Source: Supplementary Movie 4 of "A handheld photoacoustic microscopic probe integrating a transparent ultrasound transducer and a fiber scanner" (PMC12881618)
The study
The authors build a small handheld photoacoustic microscopy probe, in which pulsed 532 nm light is absorbed in tissue and the resulting ultrasound is detected, and test it in living rats and mice.

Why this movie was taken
It tests contrast-enhanced imaging. The ear of an anaesthetised 6-week-old BALB/c nude mouse is imaged with the probe fixed to a stage, before and after a local injection of Evans blue dye (3%, 5 µl, into the ear skin), which binds albumin in the interstitial fluid. Left: photoacoustic maximum amplitude projection of a round field about 2.6 mm across, in a black-red-yellow scale; absorbers are blood (haemoglobin) and the dye. A blue-purple overlay marks what the authors label lymphatic vessel. Right: a graph of lymph vessel area (blue, mm²) and change in photoacoustic amplitude (red, dB), with a yellow line as time cursor; the curves are drawn in full from the first frame. One volume per 1.5 s; the printed clock runs from -30 to 300 s. Scale bar 500 µm.

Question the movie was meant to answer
What, if anything, changes in the vessels visible in the ear after Evans blue injection, where, and over what time?

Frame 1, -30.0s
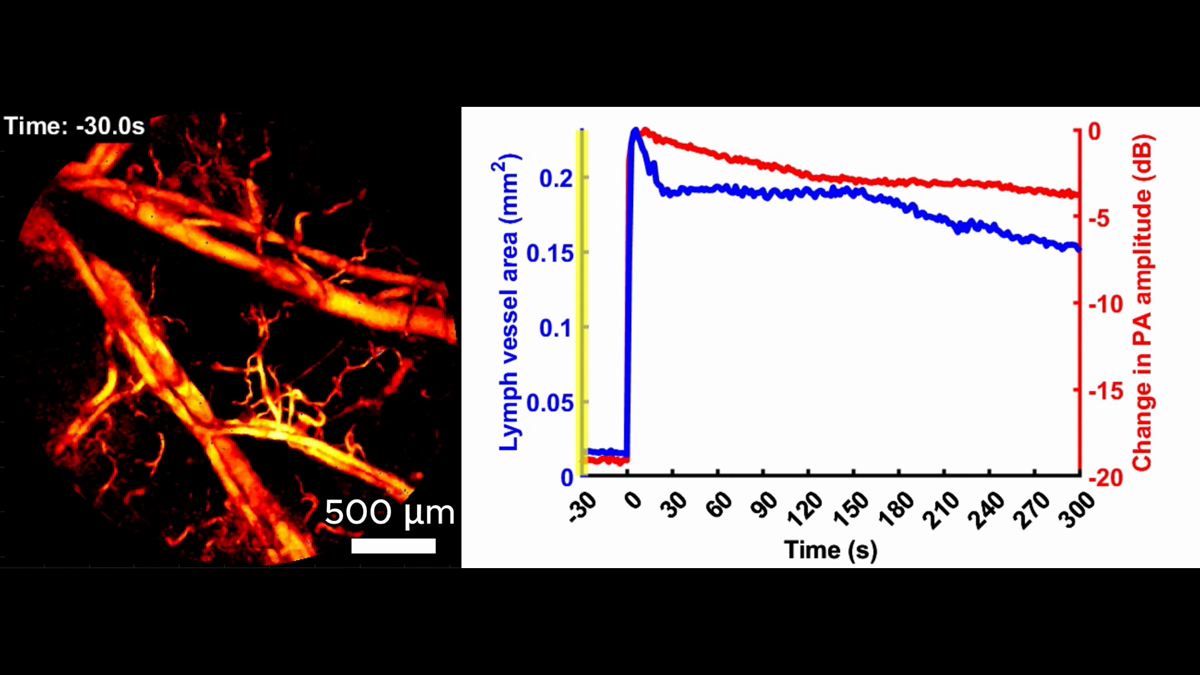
The mouse ear is a thin sheet of skin supplied by paired arteries and veins, which branch into arterioles, capillaries and venules. At 532 nm, haemoglobin in packed red cells absorbs strongly, so the blood itself outlines these vessels. Two large trunks cross the field, each with a thinner companion running alongside a wider vessel. These are probably artery-vein pairs, the wider one the vein, although a single wavelength cannot confirm that. Fine, tortuous branches leave them to feed the skin between.

A second network should share this tissue. In skin generally, blind-ended initial lymphatics take up fluid and protein that leak from capillaries, and pass them to collecting vessels with valves and contractile muscle. Lymph normally carries almost no red cells, so these vessels lack a natural absorber. Evans blue placed in the interstitium binds albumin, which is too large to re-enter blood capillaries easily and so drains preferentially into lymphatics. The experiment asks whether that route becomes visible, and how long the dye stays.

Thirty seconds before injection, only blood vessels show, and the spaces between the trunks are mostly dark. No lymphatic is marked; the small non-zero baseline area on the graph (about 0.015 mm²) is probably background rather than lymph.

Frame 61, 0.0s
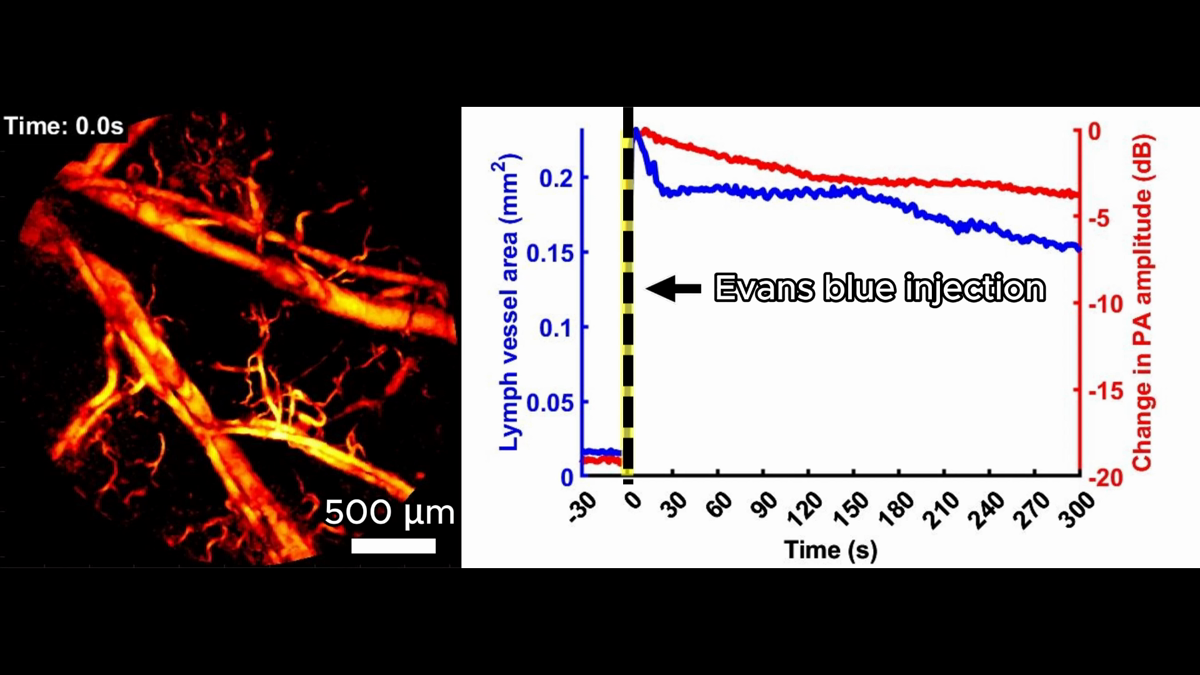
The ear's blood supply holds steady for the 30 s up to injection. The same trunks, companions and fine branches persist with no visible change in calibre, so there is no sign of vasoconstriction, dilation or bleeding. Blood is certainly moving through them, but a map of haemoglobin taken every 1.5 s shows where red cells are packed, not how fast they travel.

The tissue between the trunks stays dark, and lymph area and amplitude remain flat at about 0.015 mm² and -19 dB. Because 0 dB is set at the later peak, -19 dB means roughly one-ninth of that amplitude, as expected if lymph has almost no absorber of its own.

The injection is marked at 0 s, but no dye-filled vessel is visible yet. Evans blue has probably not reached the imaged tissue when this volume was recorded. This stable baseline means that a new vessel appearing next would be hard to attribute to spontaneous blood-flow changes.

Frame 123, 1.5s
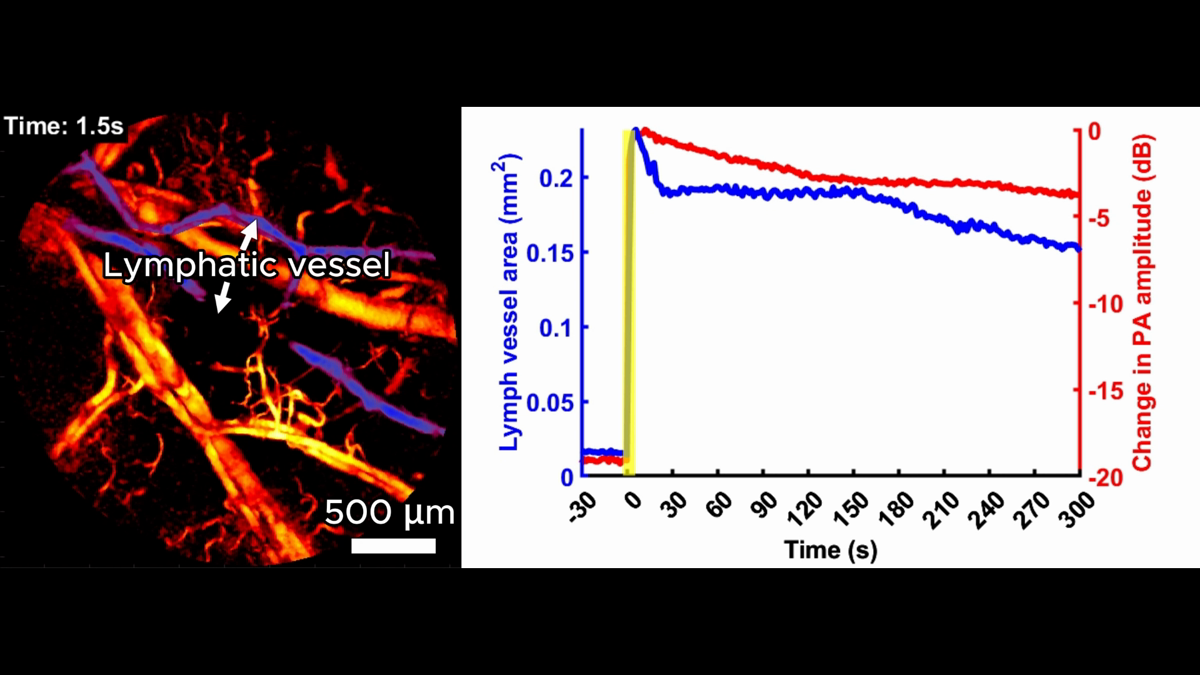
Lymphatics in the ear skin have now filled with Evans blue, and its absorption at 532 nm gives their lymph the contrast it lacked. In the first post-injection volume, a branched vessel crosses the upper blood-vessel pair, and separate segments lie in the formerly dark tissue between the trunks. These segments could belong to one vessel with an unfilled or hidden stretch. The routes are traced by the authors' overlay, but their absence before injection and courses distinct from the blood trunks support a lymphatic identity.

The traced vessels already cover roughly 0.16 mm², and amplitude has climbed about 17 dB. Such extensive filling by the first volume is probably driven by injection pressure forcing fluid through the loose junctions of initial lymphatics, rather than by slow albumin drainage or vessel pumping. Its speed cannot be measured if recording paused for the injection.

The tissue changes too. A faint haze appears between the two lymphatics and beside the lower trunk, near the end where the trunks converge, and a diffuse patch appears beyond the upper lymphatic; both are probably dye in the interstitium. At that converging end the upper blood trunk loses about two-thirds of its displayed signal at once. Injected fluid may be compressing or displacing it there, or dye above it may be absorbing the light. The rest of the blood network keeps its paths and brightness, so the new vessels are dye entry, not growth or dilation of the blood supply.

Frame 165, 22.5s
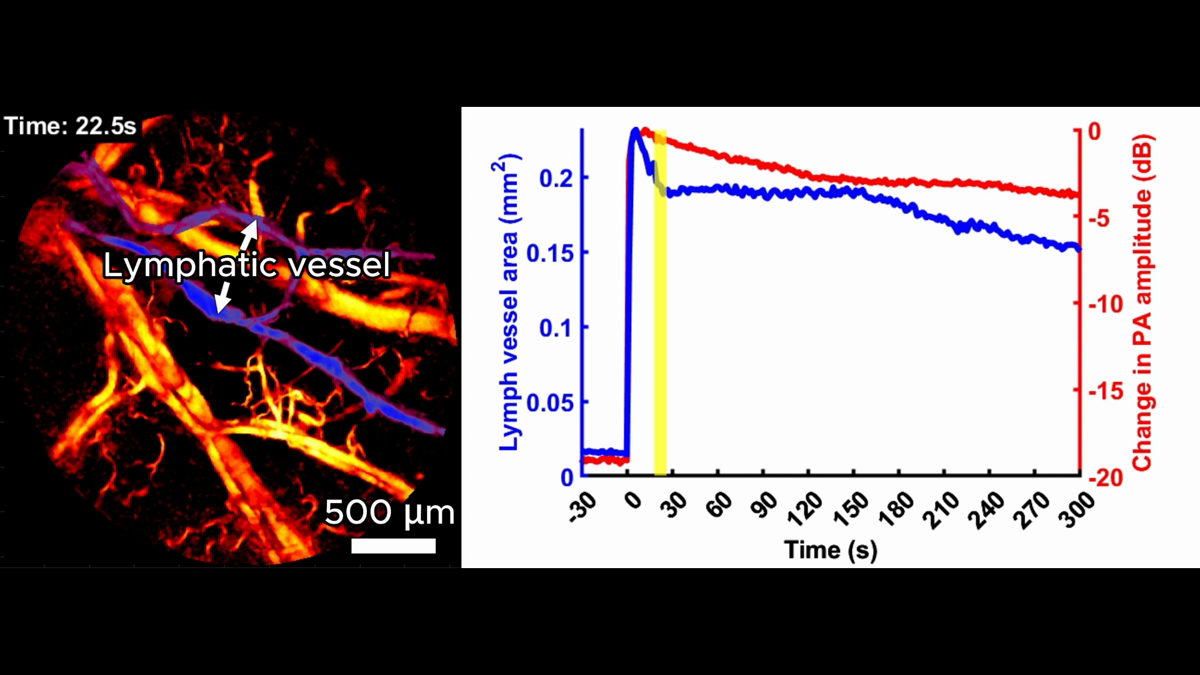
The lymphatic network finishes filling, then starts to lose dye unevenly. By 3.0 s Evans blue fills the gap between the two lower segments, showing that they belong to one vessel, and a thin branch now links it to the upper lymphatic. About 0.6 mm of vessel fills within one 1.5 s volume, a pace that fits pressure-driven entry. Lymph area peaks near 0.23 mm² at about 4–6 s. Because dye lay on both sides of the gap and partway along the branch at 1.5 s, flow direction is unclear. The lower vessel's bulges and narrowings suggest a valved collector, though no valve is resolved.

Area then falls to about 0.19 mm² by 22.5 s, while amplitude, which peaks near 11 s, drops only about 0.6 dB. The upper vessel loses far more of its dye-filled area than the lower, so dye is probably being diluted or carried off along the upper route first. Recoil after injection pressure eases could also reduce area, as could dim edges falling below threshold.

The haze near the converging end of the trunks persists, while the diffuse patch beyond the upper lymphatic fades by more than half. The upper trunk's converging end regains only part of its lost signal; its outer stretch strengthens slightly, and the lower trunk holds steady.

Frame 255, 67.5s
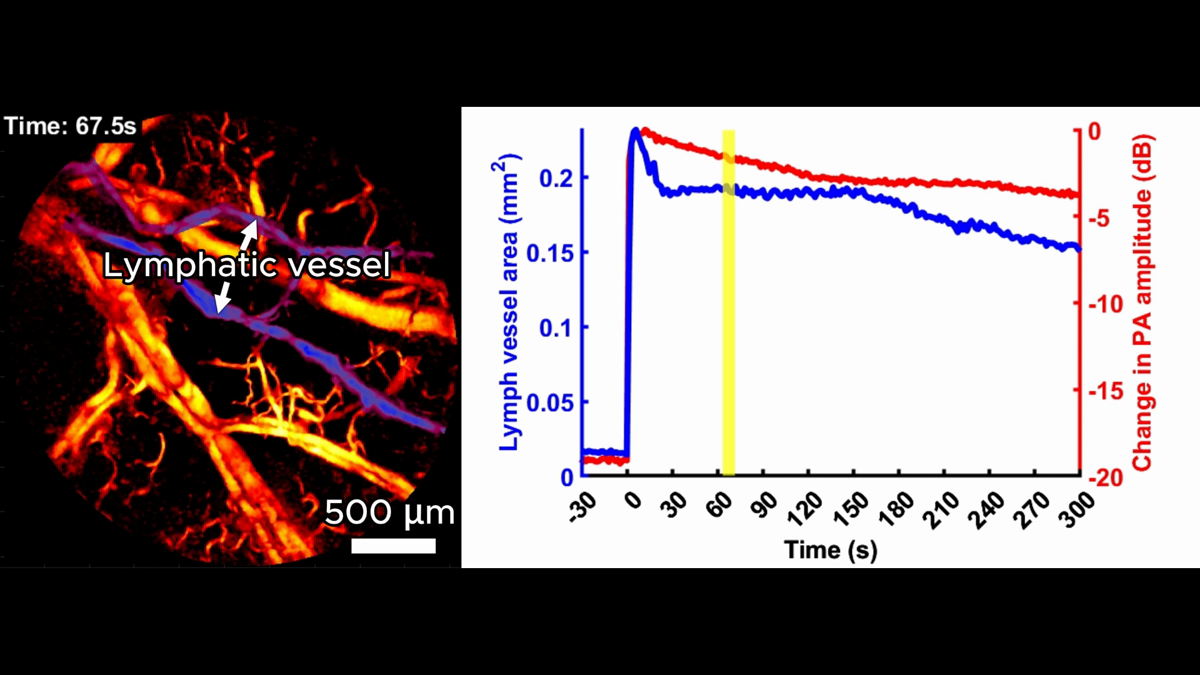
The lymphatics now hold their overall size while losing dye. Lymph area levels off near 0.19 mm² from about 25 s, yet amplitude keeps sliding, from about -0.6 to -1.7 dB, roughly a 12% loss. The lower vessel dims gradually along its length, most clearly in its narrower stretches, while the wider bulges, which hold a thicker column of dyed lymph, stay strongest. The arm of the upper vessel that crosses the trunk's converging end fades most. Fresh, undyed lymph is probably diluting the Evans blue as it drains onward; photobleaching could contribute. Tissue along most of the lower vessel stays dark, so dye is not visibly leaking through that wall. The haze near the converging end persists and could be injected dye still in the interstitium.

This split between area and amplitude favours pressure recoil, or rapid emptying of the upper route, for the earlier area drop, and weakens the threshold explanation: dim edges should have kept dropping out. No rhythmic narrowing is evident. Work in mice suggests that isoflurane and pentobarbital inhibit lymphatic contraction (cited in PMC13568506), and brief contractions could be missed at 1.5 s sampling.

The lower blood trunk is unchanged, but the upper trunk begins to dim where the link branch crosses it.

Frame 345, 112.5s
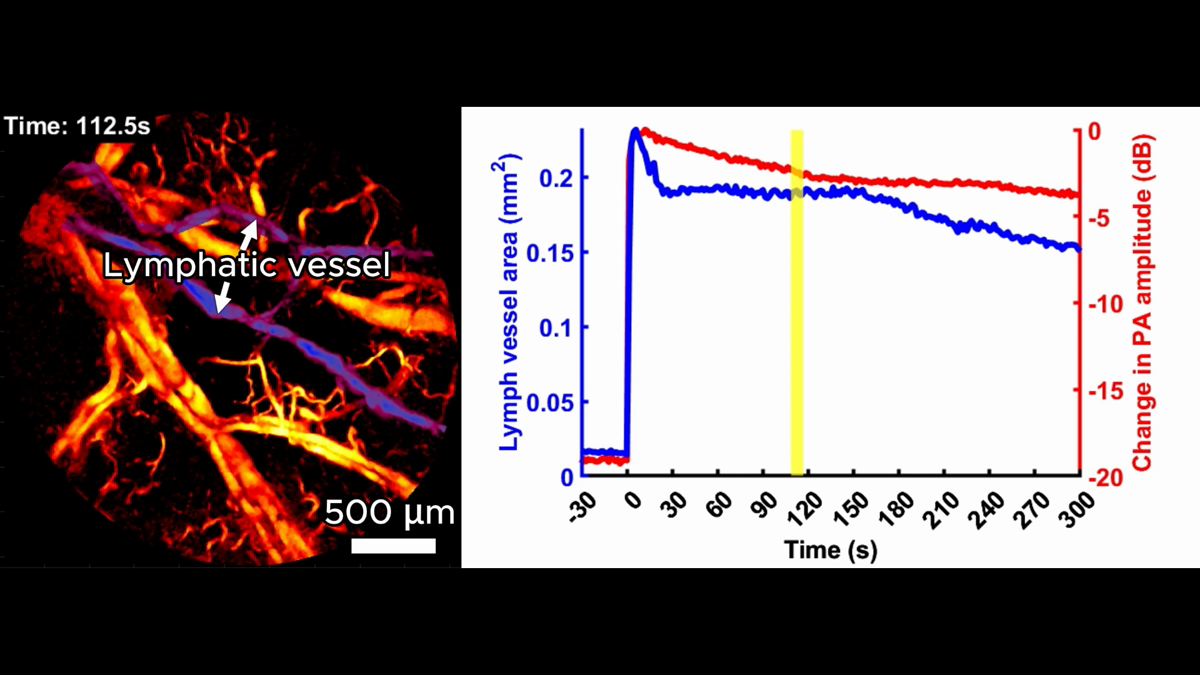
The lymphatics keep losing Evans blue without narrowing. Area stays near 0.19 mm², while amplitude slips from about -1.7 to -2.4 dB, leaving roughly three-quarters of its peak. In the lower vessel, the strongly absorbing cores shrink even within the wide bulges, while its outline and the thin branch to the upper vessel persist. Inflow of undyed lymph with slow onward drainage would explain this. No moving dye front or contraction wave shows a flow direction.

The upper blood trunk now loses about half of its displayed signal where the link branch crosses it, and the part beyond tapers toward a gap. Local swelling could be squeezing red cells out of it. However, the lower trunk and its side branch hold steady, and fine vessels at the upper edge and beyond the lower lymphatic become clearer. Fine vessels near the upper edge have also slid about 15–20 µm from their pre-injection position, while the lower trunk has moved only a few micrometres. The skin is therefore deforming or tilting, and a change in its depth relative to the optical focus is at least as likely a cause. Such a shift could also contribute to the lymphatic fading, so the amplitude loss is not a pure measure of dye clearance.

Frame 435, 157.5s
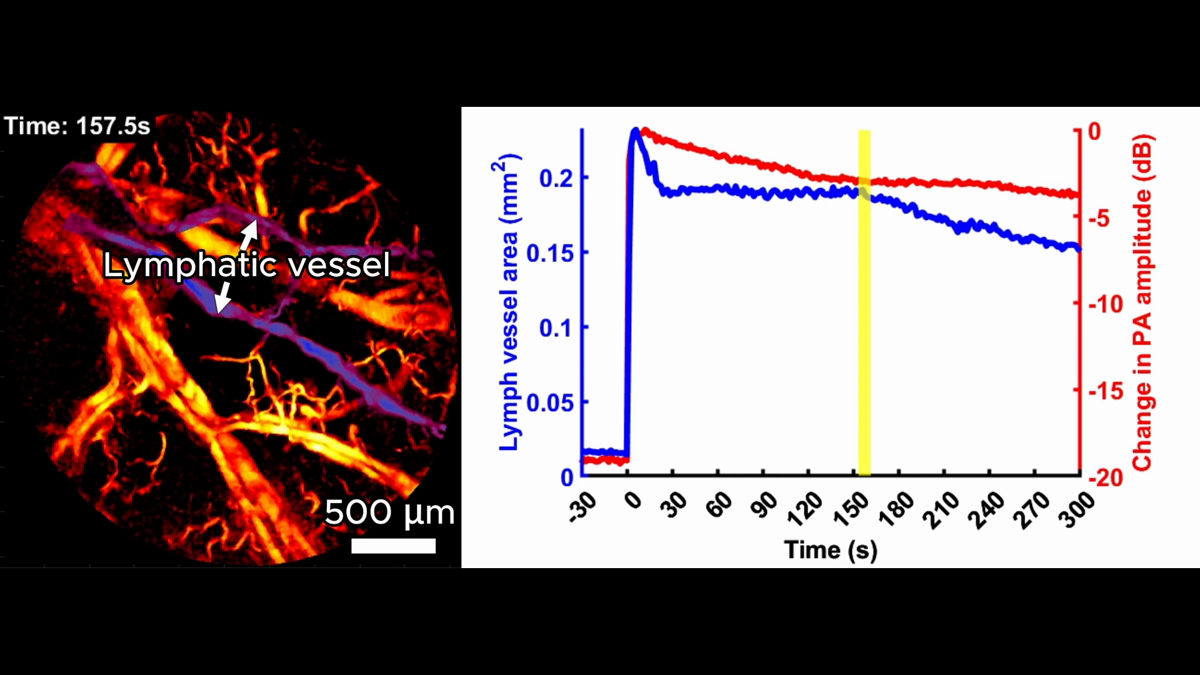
The lymphatics are now losing Evans blue more slowly. Amplitude falls from about -2.4 to -2.9 dB, with most of that loss before about 130 s, and then nearly levels off at roughly 70% of its peak. The lower lymphatic keeps its course and beaded outline while its strongly absorbing cores thin and break up, and the link to the upper vessel persists. Dye still entering from the injection depot may now nearly balance onward drainage, or drainage itself may have slowed; no moving front separates these. Area stays near 0.19 mm² until about 150 s and is only starting to slip, so narrowing cannot yet be claimed.

The blood-vessel dimming spreads along the upper trunk to its outer end, which loses about a quarter of its displayed signal. The lower trunk holds its overall signal, its far end and many fine vessels grow clearer, and only the fine branched vessel below the lower lymphatic starts to weaken. Fine vessels near the upper edge have now slid about 25 µm, much farther than the lower trunk. This pattern weakens local compression at the lymphatic crossing and favours skin tilting or changing depth, although altered red-cell packing in the upper trunk remains possible.

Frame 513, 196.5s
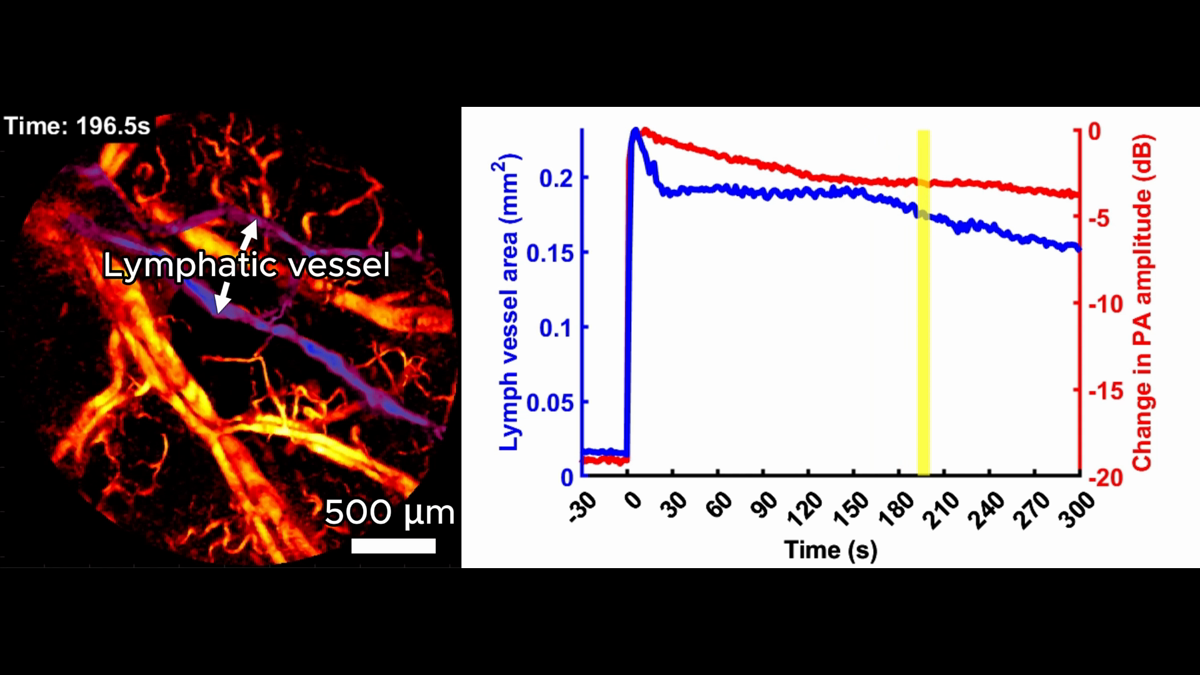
The lymphatics now shrink in dye-filled area while their dye signal holds, the reverse of the earlier pattern. Area falls steadily from about 0.19 to 0.175 mm², a loss of roughly 7%, while amplitude stays near -3 dB. The lower vessel keeps its course, its beaded outline and a strongly absorbing core in its mid-stretch bulge. The link is faint, and the upper vessel fades most, especially the arm near the trunk's converging end.

One reading is that the collectors are relaxing to a smaller calibre as injected fluid drains away, leaving dye concentration nearly constant. Alternatively, the dimmest edges and thin branches may be dropping below detection; if amplitude is averaged only over detected lymphatic area, their loss would hold that average up. That revives the threshold explanation for this later decline. The loss is too slight and diffuse to see as wall movement, and no contraction wave appears.

The blood network changes at the same time. The fine branched vessel below the lower lymphatic loses about a third of its displayed signal, starting with its side loops, and the upper trunk dims slightly more, while the lower trunk holds. The skin also moves fastest now, sliding about another 20 µm near the upper edge but only a micrometre or so at the lower trunk. A change of tilt or depth is therefore a leading alternative to true lymphatic shrinkage.

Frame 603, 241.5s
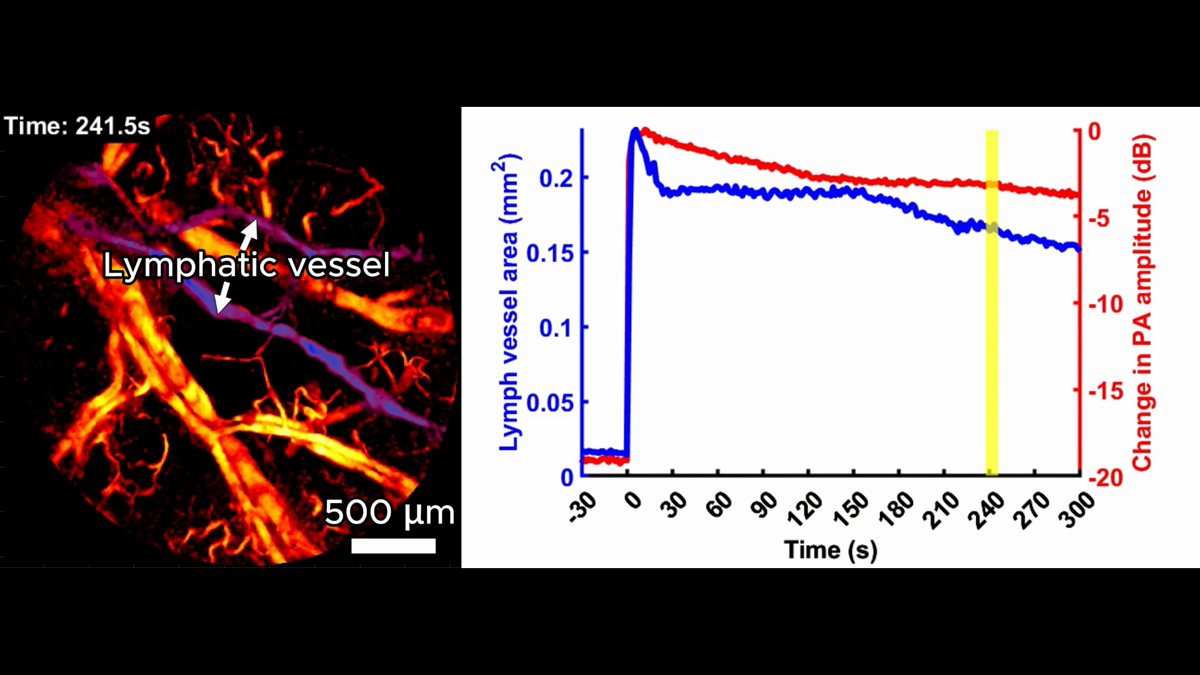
Most of the lymphatic network stays filled four minutes after injection, and its slow loss of dye-filled area pauses. Area falls from about 0.175 to 0.165 mm² by roughly 217 s, then hovers near 0.165–0.17 mm² through 241.5 s. The slight upturn within that pause is close to the trace's normal flicker, so it is not evidence of refilling or a contraction. Amplitude barely moves, ending near -3.2 dB.

The lower vessel keeps its beaded outline, its strongly absorbing cores and its faint link to the upper vessel, and no dyed segment travels along it. Dye from the injection depot is probably still replacing most of what drains away, although sluggish flow would look the same. The pause fits uneven drainage, or dim edges sitting near the detection threshold, so it does not settle whether the vessels are narrowing. It also coincides with the skin coming nearly to rest.

The large blood trunks show little change, but the fine branched vessel below the lower lymphatic keeps fading, losing about another third of its displayed signal, and its curled neighbours dim. Because the skin has almost stopped sliding, sideways movement alone does not explain this; falling red-cell filling or a continued change in depth could.

